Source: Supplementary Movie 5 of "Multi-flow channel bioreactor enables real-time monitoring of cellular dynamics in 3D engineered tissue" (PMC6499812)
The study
The authors build a bioreactor that fits under an upright confocal microscope and use it to film fluorescent human cells in porous 3D polymer scaffolds cultured with or without direct flow.

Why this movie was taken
It compares two fused macro-channel constructs, seen in cross-section. Each was made by fitting a ring (outer diameter 2 mm, central hole 1 mm) seeded with human adipose microvascular endothelial cells (ZsGreen, green) into an outer scaffold seeded with neonatal human dermal fibroblasts (RFP, red). The colours mark cell type. Left, "Control": medium goes through a bypass, not the channel. Right, "Flow": 0.1 mL/min through the channel (wall shear stress about 0.3 dyne/cm2). Images are z-projections with enhanced contrast, so brightness is not strictly quantitative. The methods give hourly scans; the printed clock runs from 2 days post integration + 0 h to + 138 h. Scale bar 500 µm.

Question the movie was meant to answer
How do the positions, shapes and amounts of the two cell types change over time around the channel, and does this differ between flow and control?

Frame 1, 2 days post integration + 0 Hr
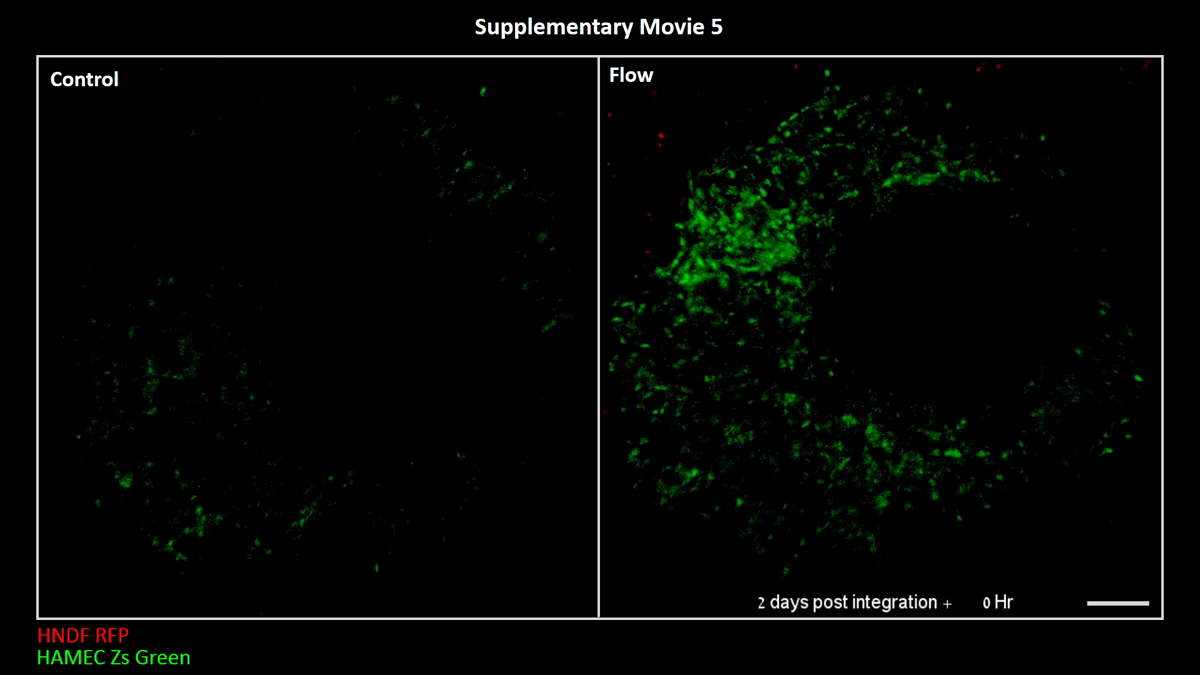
This construct is a simplified vessel wall. Microvascular endothelial cells occupy a porous ring around an open channel, and dermal fibroblasts occupy the scaffold outside it. In other co-cultures, fibroblasts supply growth factors and matrix that help endothelial cells survive, elongate and join into vessel-like networks, while endothelial cells sense shear through junctional and surface mechanosensors. Flow through the channel also improves delivery of oxygen and nutrients, so the comparison tests shear and transport together, at a shear stress that is low by arterial standards.

At this first time point the two populations are still largely separate. Under flow, endothelial cells populate much of the ring as short, scattered cells and clumps, with one crowded patch where neighbours probably touch; they form no clear network or continuous lining around the channel. The control ring holds only sparse, dim endothelial clusters. Fibroblasts are barely detectable, appearing as a few rounded spots outside the ring, mainly in the flow construct, so they have not visibly invaded it.

The constructs therefore start unequal. Uneven seeding, imaging depth or any flow exposure before filming could explain this, so each is best judged against its own starting state.

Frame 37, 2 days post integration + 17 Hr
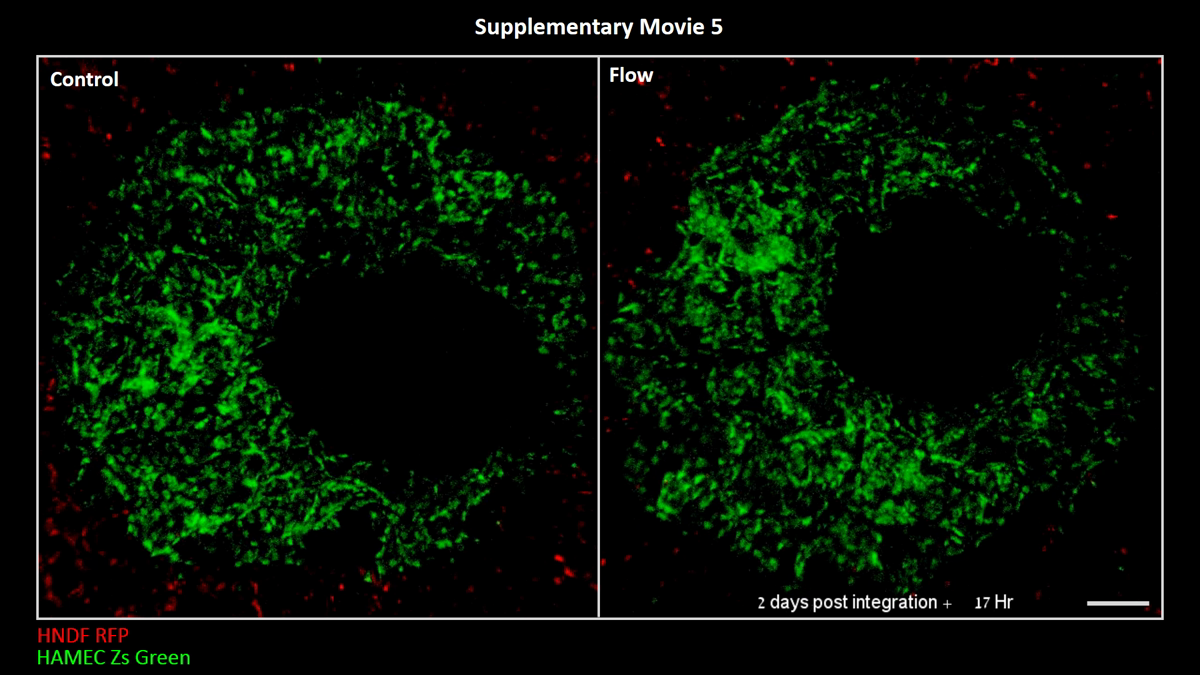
Endothelial cells now occupy most of the ring in both constructs, and the control has caught up with flow. The control ring goes from nearly empty to well populated mainly between about 2 and 8 h, then changes more slowly. Division cannot plausibly do this, since endothelial cells usually need about a day to double. More likely, cells already present came into the imaged depth as the scaffold settled or focus shifted, perhaps with some spreading and migration. My earlier description of a sparse control ring therefore probably reflected poor detection rather than few cells.

Under flow, the gain is gradual: the crowded patch persists while the thinly populated far side of the ring fills in. Many cells in both rings are short and elongated, and neighbours seem to touch in places, but neither channel has a continuous lining.

Fibroblasts become detectable around both rings, mostly by 14–17 h and more densely beside the control. They remain outside the endothelial zone, so no invasion or flow advantage is evident yet.

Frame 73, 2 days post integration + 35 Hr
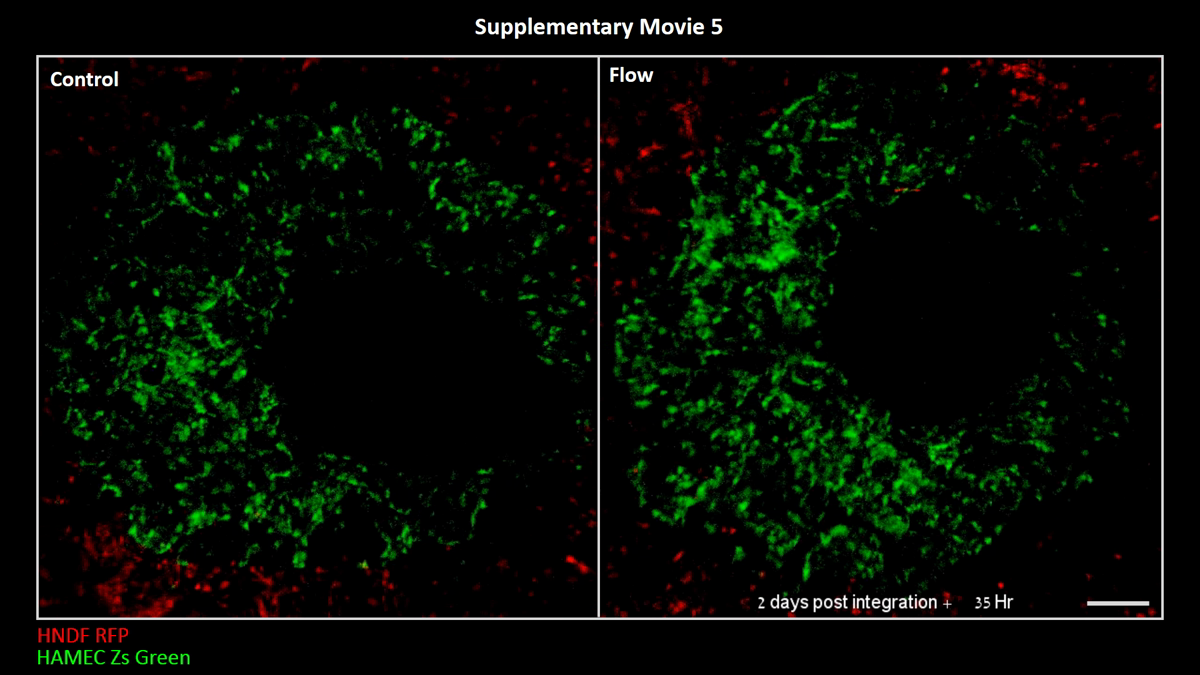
Endothelial coverage is starting to diverge: the control ring loses more cells from view than the flow ring. Control cells stay dense until about 24 h, thin by 27–29 h, partly recover at 32 h and are sparser again at 35 h, especially beside the channel and along the ring's upper arc. Flow cells dim and recover in the same scans, so much of each dip is shared detection, but by 35 h the flow ring still shows about 70% of its 24 h coverage and the control only about half. Many control cells look short or rounded, with more gaps between them. Retraction, detachment or death under poorer oxygen and nutrient supply could explain the difference, but no dying cell can be identified. Under flow, connected-looking clusters remain, although the far side stays thin. Shear-supported survival or better transport is plausible; they cannot be separated here.

Fibroblasts become denser outside both rings, in patches hugging the ring's border, probably by spreading and proliferation. Their signal swings within 3 h, too fast for growth, so focus or detection contributes. A few fibroblast signals reach the endothelial zone, including a short group at the flow channel's upper rim from 32 to 35 h, but sustained invasion is not established.

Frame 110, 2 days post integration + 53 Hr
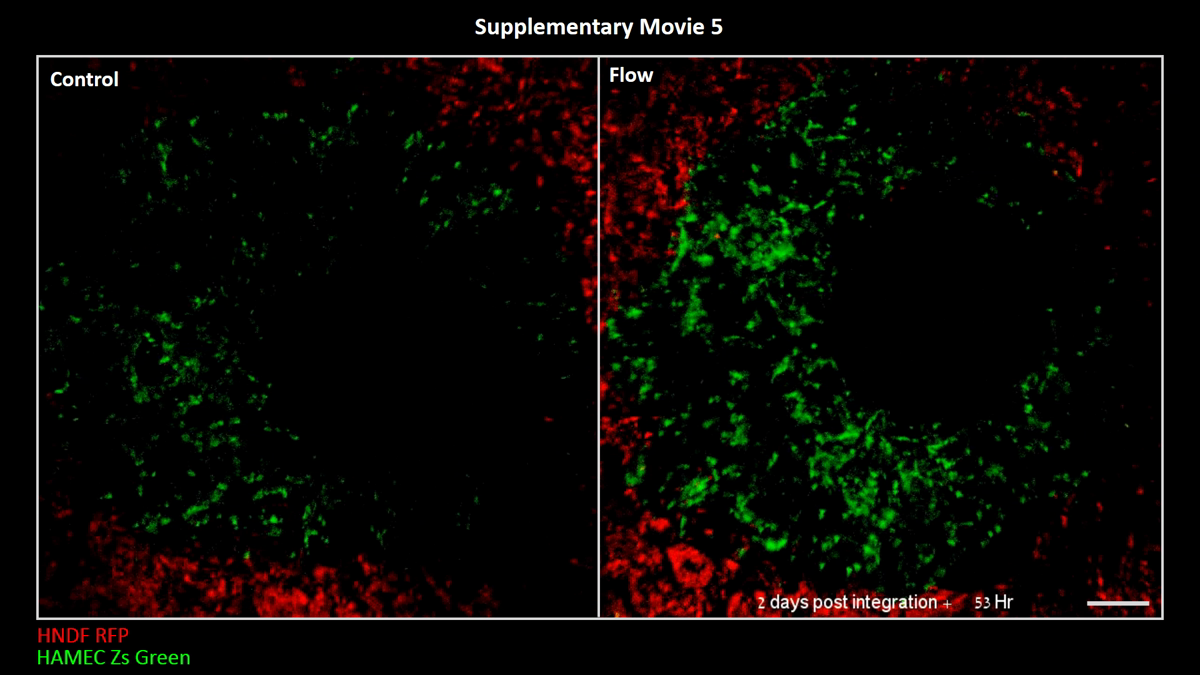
The endothelial populations now clearly diverge: the control ring loses most of its visible cells, while the flow ring thins but keeps substantial clusters. Control cells hold until about 42 h, decline through 48 h and are sparse by 50–53 h; from 42 to 53 h visible coverage falls by about four-fifths in the control and two-fifths under flow. The channel-side zone empties most completely, leaving dim, short remnants mainly in the once-dense outer part of the ring. Fibroblasts in the same construct become more prominent up to about 51 h, so a general loss of focus cannot explain the whole decline, although the ring alone could have shifted in depth, and both cell types in both constructs dim together at 52 h. Death or detachment near the unperfused channel is plausible, but neither is seen directly.

Under flow, gaps open from about 44 h between compact endothelial clusters, consistent with retraction and cell–cell aggregation alongside some loss. Slower loss under flow is a possible reading, but this single pair does not establish it.

Fibroblasts form dense sheets outside both rings, probably by proliferation and spreading. By 53 h, one group in the flow construct encircles a dark space, probably lining a scaffold pore. A few reach the endothelial border, but the populations remain largely separate.

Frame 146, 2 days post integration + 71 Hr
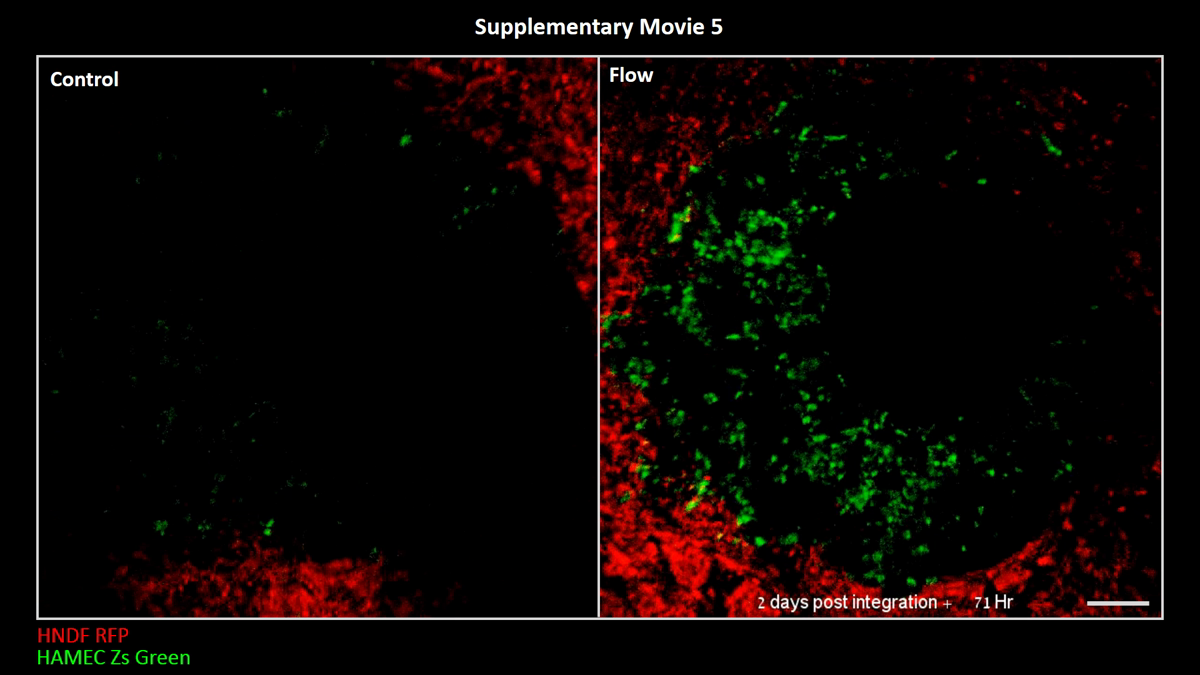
Fibroblasts begin to reach the flow channel, while the control endothelial population nearly disappears from view. Under flow, isolated fibroblasts show at the channel's upper rim at 53–57 h, and from about 64–66 h several persist there in the same place, at the inner side of the thinly populated upper ring. They probably migrated through scaffold pores, though arrival from another depth is possible.

Control endothelial cells drop sharply between 53 and 56 h, partly reappear in scans up to about 66 h, then fade to a few remnants at 71 h. The rebounds mean depth or detection contributes, although continued death or detachment could add to it. Several of the clearest survivors lie near fibroblasts, which could reflect paracrine support or better supply from outside the ring.

Under flow, endothelial clusters persist beside the channel but break into shorter, more separate cells with wider gaps, suggesting retraction and slow loss rather than network formation.

Fibroblasts thicken around the flow ring, filling much of the pore they encircled at 53 h. From about 64 h they also form a curved band along the ring's border, probably spreading along the scaffold interface. Mixed signals there increase, consistent with contact or early intermingling, although projection can overlay cells at different depths. Fibroblasts also become denser beside the control.

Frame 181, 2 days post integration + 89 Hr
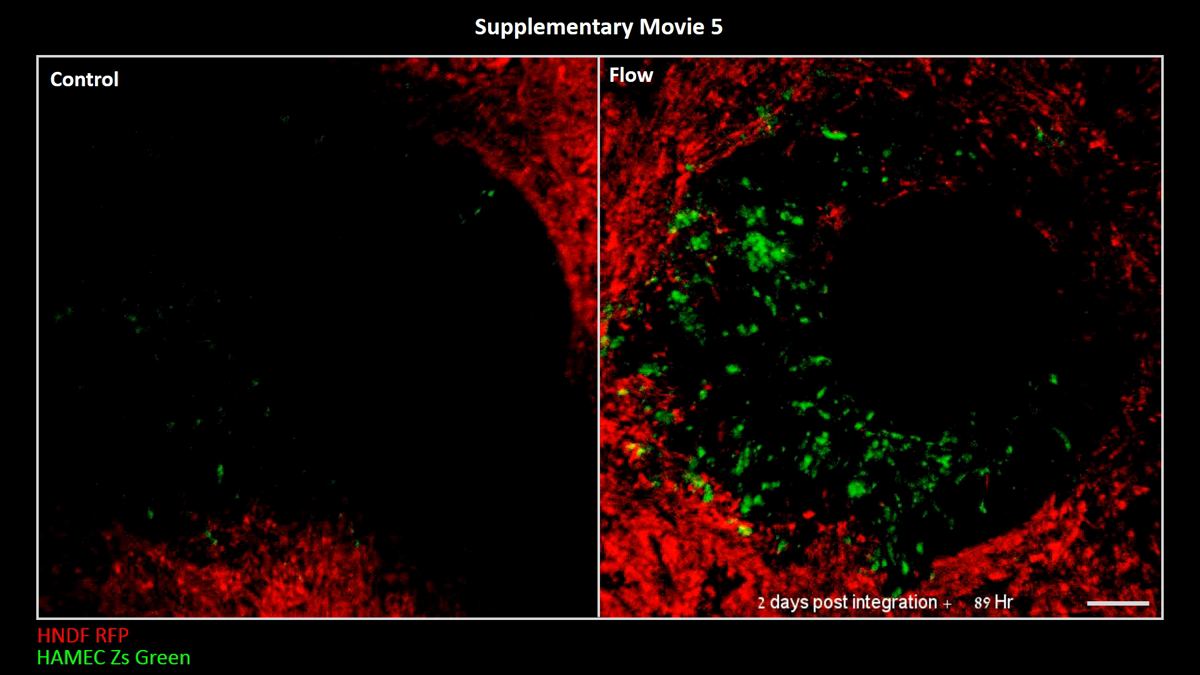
Fibroblasts extend their foothold along the flow channel, while the control fibroblasts stay essentially outside their ring. The few cells already at the flow channel's upper rim become a thin, broken trace of it by 81–83 h. A second group appears at the shoulder beside the main endothelial clusters by about 75 h, persists and grows through 89 h, and others settle along the upper far side, where endothelial cells are sparse. They probably migrated through scaffold pores into vacated space, though arrival from another depth or by attachment from the medium is possible.

At the flow ring's border, fibroblasts change from scattered spots into elongated strands running along the interface, consistent with contact guidance and contractile tension. In the control, they join into a dense sheet with a smooth curved edge that extends further along the ring, so this organisation does not require channel flow. Brightness dips in both constructs, such as those at 80 and 86 h, reflect detection.

Flow endothelial cells keep thinning. A loose, ring-like cluster closes into a compact clump by about 80–83 h, suggesting aggregation rather than tube formation. Only scattered control endothelial cells remain, with no sustained recovery.

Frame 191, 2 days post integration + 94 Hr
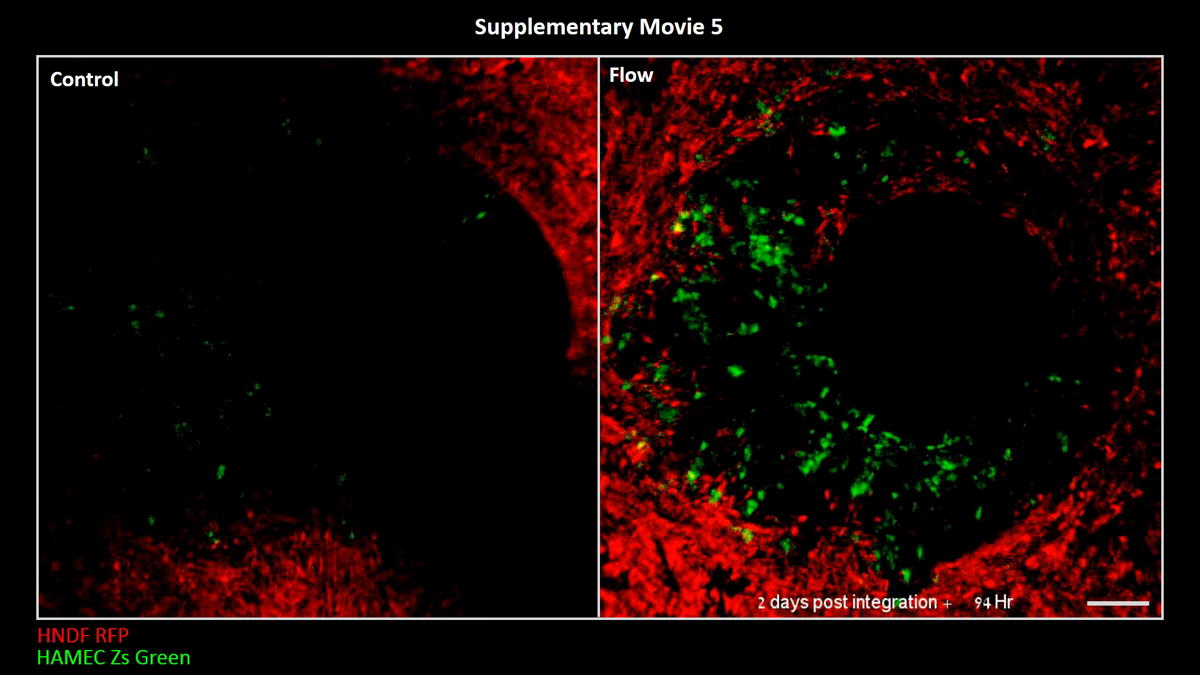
Under flow, fibroblasts consolidate their foothold at the channel. The few cells at its upper edge at 89 h become a more continuous, though still broken, arc by 92 h. The arc fades with the rest of the fibroblast signal at 93 h and is back at 94 h, so that dip reflects detection, while its return in the same place supports a settled population. Many of these cells lie along the curve of the rim. Because medium runs through the channel, roughly perpendicular to this section, guidance by the scaffold edge and tension between neighbours probably explain this better than alignment with flow.

At the ring's outer border, a mixed endothelial–fibroblast spot brightens by about 91 h and persists, consistent with close contact, though projection overlap remains possible. Flow endothelial clusters largely hold their positions, without sprouting or forming a lining, so their loss is slow on this timescale. Control fibroblasts still stop at the ring's border, and its few endothelial remnants show no real recovery.

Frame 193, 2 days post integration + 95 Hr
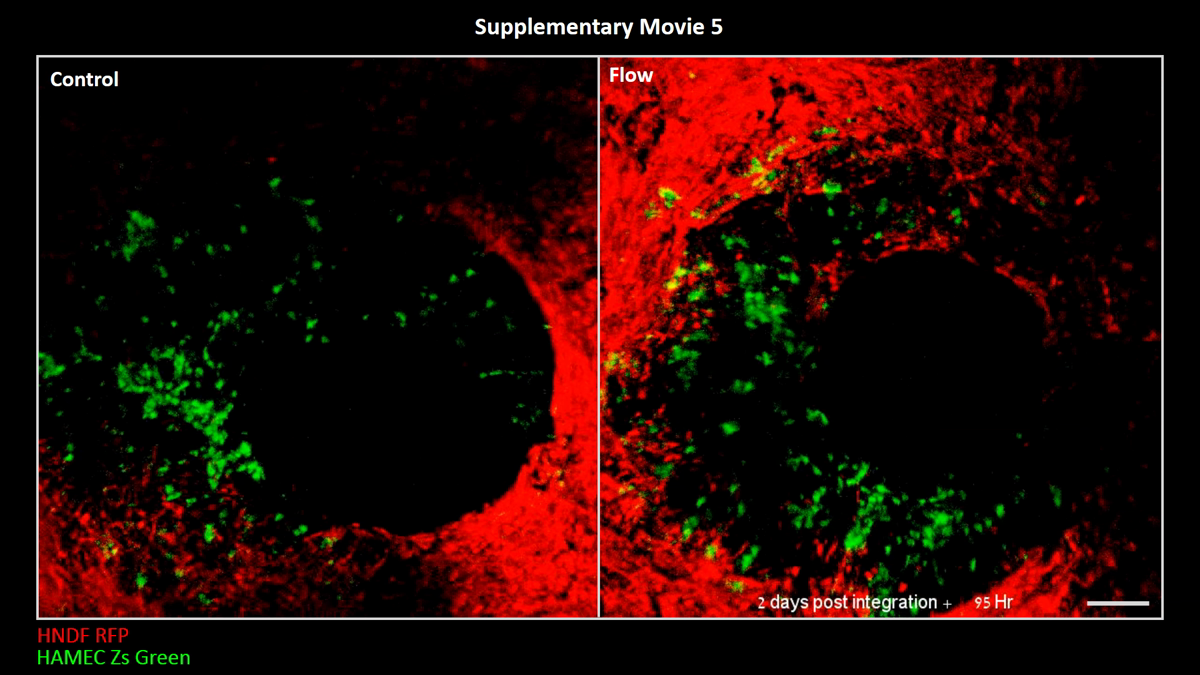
Most of this jump is a change in what the microscope reaches, not in the cells. Within one hour both constructs move together, in the same direction and by nearly half a millimetre, and both cell types brighten in each. The control ring regains a dense endothelial patch beside the channel and its fibroblasts expand into a bright sheet. Division or migration cannot do this, so repositioning and refocusing are the likely cause.

This corrects my earlier account: many control endothelial cells had left the imaged depth rather than died or detached, so flow's survival advantage was overstated. Visible control coverage is still only about a quarter of its early peak, so some real loss remains possible.

In the control, fibroblasts now follow a smooth curve further around the dark central region and mingle with endothelial cells at the ring's lower border. Where the ring was thinnest, on its lower far side, this curve lies close to the original channel rim, so they may not stop at the ring's border there as I said. A thin line of endothelial signal near that edge could be aligned cells along a scaffold strut, but it does not establish a vessel.

Under flow, the main endothelial clusters persist. The fibroblast arc at the channel survives the reset and can be followed further around the rim, supporting a settled population there.

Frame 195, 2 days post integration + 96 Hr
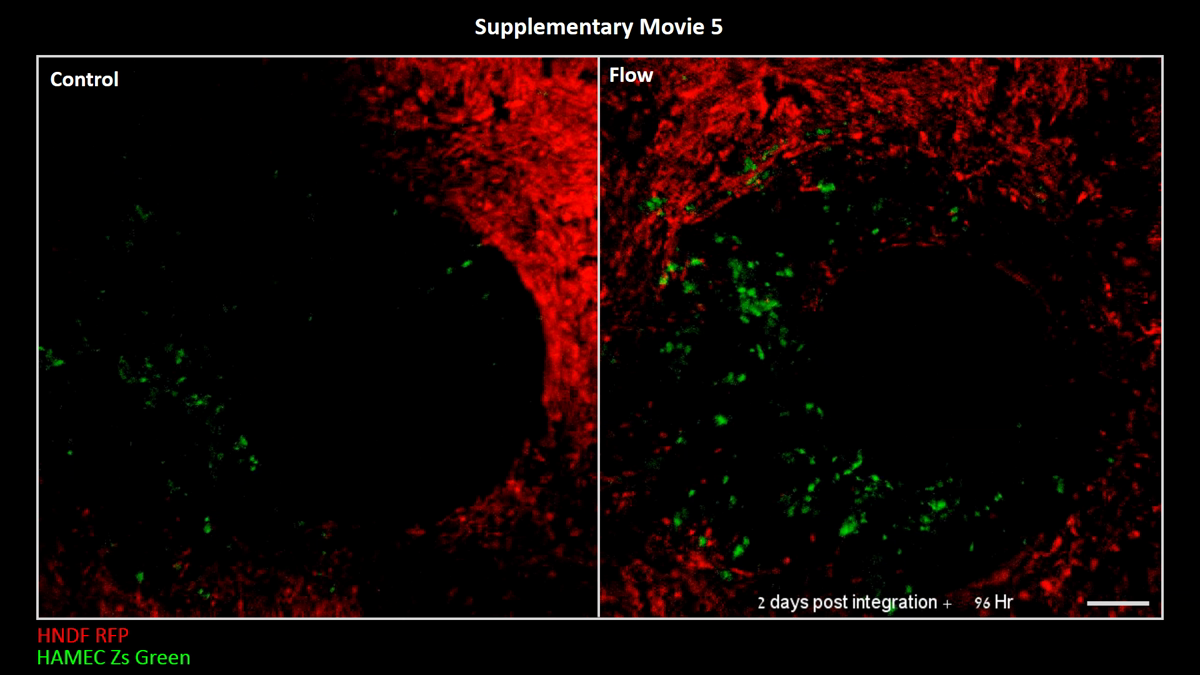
The cells have probably changed little in this hour; the imaged layer has shifted again. The control's endothelial patch shrinks to small remnants in the same places, while its fibroblasts brighten above the dark central region and fade below it. Such opposite changes within one construct fit a tilt or depth shift, not death on one side and growth on the other. The control's endothelial decline therefore remains uncertain, and the thin endothelial line seen at 95 h is gone, which weakens any reading of it as a vessel.

With less saturated signal, fibroblast organisation is clearer: under flow they form elongated bundles along the ring's border, consistent with contact guidance and tension, and the control has a similarly dense sheet of elongated cells without channel flow. Flow endothelial clusters hold their positions, and the fibroblast arc at the channel survives as faint fragments. Several mixed spots at the flow border now look mainly endothelial, so my earlier suggestion of contact there partly reflected projection overlap.

